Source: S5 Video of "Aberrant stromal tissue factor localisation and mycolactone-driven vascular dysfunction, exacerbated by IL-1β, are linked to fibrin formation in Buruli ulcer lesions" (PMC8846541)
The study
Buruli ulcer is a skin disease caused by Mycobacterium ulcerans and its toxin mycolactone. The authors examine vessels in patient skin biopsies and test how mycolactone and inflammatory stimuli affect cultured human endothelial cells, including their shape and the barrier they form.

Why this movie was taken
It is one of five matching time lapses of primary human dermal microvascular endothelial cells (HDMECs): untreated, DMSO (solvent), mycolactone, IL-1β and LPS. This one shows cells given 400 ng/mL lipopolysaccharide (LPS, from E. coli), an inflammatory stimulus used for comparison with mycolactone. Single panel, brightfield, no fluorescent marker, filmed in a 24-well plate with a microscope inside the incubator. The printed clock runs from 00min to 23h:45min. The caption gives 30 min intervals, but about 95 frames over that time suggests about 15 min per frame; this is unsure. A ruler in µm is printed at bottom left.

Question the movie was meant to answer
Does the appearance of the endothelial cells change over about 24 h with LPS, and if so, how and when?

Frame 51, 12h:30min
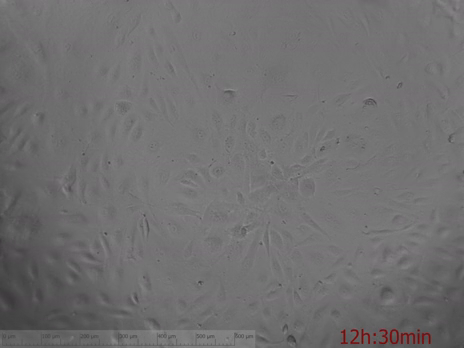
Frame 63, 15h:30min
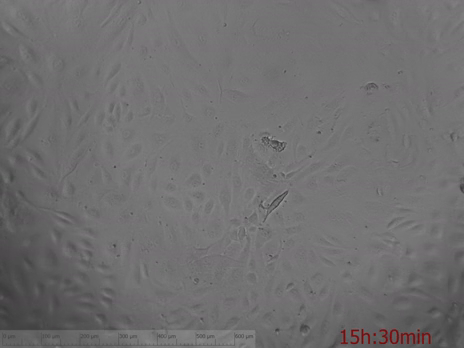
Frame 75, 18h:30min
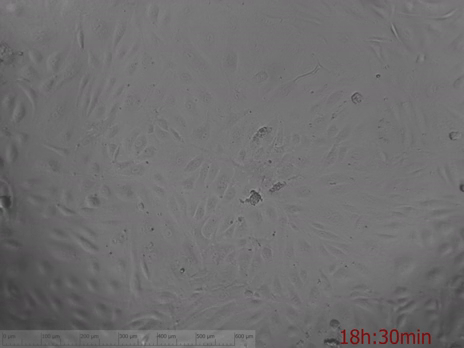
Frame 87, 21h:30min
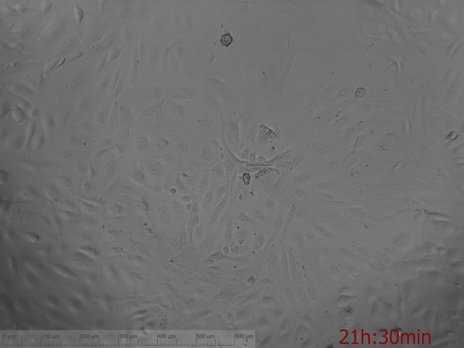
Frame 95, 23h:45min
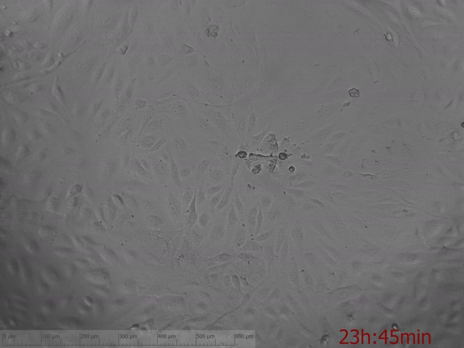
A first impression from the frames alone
Both ends of a tense band collapse within 15 min and stay tethered by a strand. Seen: the band tightens from about 20 h, still spans the hub at 21 h 45 min, and by 22 h both ends are dense ragged bodies joined by a strand that lasts to 23 h 45 min. Inference: if the ends are two cells, their near-synchronous death suggests a mechanical or chemical link, such as shared junctions, gap junctions or an old intercellular bridge. If they are one long cell, it split into two masses. Tension may be a cause of death or its first sign.

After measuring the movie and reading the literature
Stretched vessel-lining cells break down together
In one place in one movie, about 22 hours after a bacterial inflammatory stimulus, both ends of a stretched band of vessel-lining cells broke down within about 30 minutes and left a dark strand, but nothing shows that one end's death caused the other's or that the strand tied them together.

The tests this claim needs, namely nuclear number, caspase timing, tension and blocked coupling, cannot be run on an unlabelled brightfield movie. What follows concerns one band in one hub of one LPS movie.

The event is real. At 21h45 a concave band still spans the crowded hub; at 22h00 its left arm is a ragged condensing mass and its right end a round dark body amid fragments. The change is local, with no jump in overall frame difference or drift.

The details are softer than first written. By eye the left arm beads one frame before the right, and bead counts agree, but texture does not, so the order rests on one frame. The right end has two granular lobes and a third body appears at frame 90, so there are probably two or three cells, though no nucleus is marked. The strand's dark ridge is present before collapse and darkens further afterwards. It is usually interrupted beside the left body, although halos could cause the gap. The end bodies stay about 110 um apart, but off-band corpses are a divided control: one of two moved alike. A tether is neither shown nor excluded.

Does the timing imply coupling? In the same hub, one pair with no visible joining band died one frame apart at frames 61-62, about 150 um apart. Among six hub deaths placed at random, at least one such close gap is expected 73% of the time. The full cluster of three close gaps is less usual, 4.6%, which leans towards a shared local cause; it is post hoc and hand-listed. Neither number singles out the band.

No paired band collapse was found in three independent comparison movies, examined by sheets and crops; the posted IL-1b movie repeats the mycolactone footage. One untreated cell left lumps on a strand, so that shape does not need LPS.

The best reading is apoptosis-like breakdown of a few overlapping cells with a compacted residue. A single fragmenting cell, or linked deaths, remain possible. The paper does not discuss the event, though its Fig 5D LPS end-point panel appears to show the cluster, and its viability panel shows a few percent dead HUVECs after LPS. The nearest opened paper describes apoptotic HUVECs leaving membrane tracks (PMC12528690); endothelial death spreading through gap junctions is also known (PMC3402439). What is left as new is one unlabelled example, so interest is low.

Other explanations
1. One long cell that broke into lumps, about 0.20. FOR: 1 untreated cell did so, over about 20 px. AGAINST: needs a cell over 150 um; two right lobes and a third body.
2. Causally linked deaths (junctional pull, gap-junction or other signal), about 0.10-0.15. FOR: shared band; left beaded one frame earlier by eye; 4.6% for the whole cluster of close gaps. AGAINST: 1 unjoined pair was as close in time; at least one such gap among six deaths is expected in 73% of simulations; left-first rests on one frame and texture does not support it.
3. Shared local stress in the hub, without a signal along the band, is compatible with the best explanation and cannot be separated from rival 2. Sister cells dying at similar times (PMC6303304) would be one form; lineage was not traced.
4. Tension as cause. The ridge deepens from about frame 84, but tension was not measured and early apoptotic contraction would look the same. Untested.
5. Imaging artefact, under 0.05.

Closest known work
Nearest: PMC12528690 (opened). Apoptotic adherent cells, including primary HUVECs, retract and leave actin-rich membrane tracks on the dish, ROCK1-dependent. Same: endothelial remnants after rounding. Differs: markers, BH3-mimetic trigger, single cells, no prior band. Left as new: only one unlabelled example in which two ends of a pre-existing band collapse within 30 min.
PMC3402439 (opened): death spreads between endothelial cells through gap junctions after local oxidative injury. Differs: photo-induced, over hours, tested with inhibitors.
PMC6303304 (opened): time-to-death of sister leukaemia cells is correlated. Differs: no band, drug-treated non-adherent cells.
PMC4490561 (opened): beads-on-a-string in apoptotic monocytes. Differs: protrusions grow after blebbing.
PMC3542028, PMC11990420 (search results only): LPS-induced apoptosis or damage in endothelial cells.

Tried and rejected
Dark-body event detection mixes dividing, floating and dying cells, so no death rates are given. A stricter detector with space-time permutation found no excess of close pairs (p 0.19-1.0 in all movies and radii), but it missed the band's left body and the frame 61 body, so it fails its own positive control and is not counted. The hub simulation gives 73% for at least one close gap and 4.6% for at least three; its events were hand-listed and its window (frames 57-95) chosen afterwards. Constant spacing as evidence about a tether was dropped, since only 1 of 2 off-band corpses moved alike. Splice, drift and global disturbance were rejected. S4 was rejected as independent. A clustered collapse in S3 at frames 41-42 was not a band. Four searches on linked or tension-driven death found no matching endothelial time lapse.

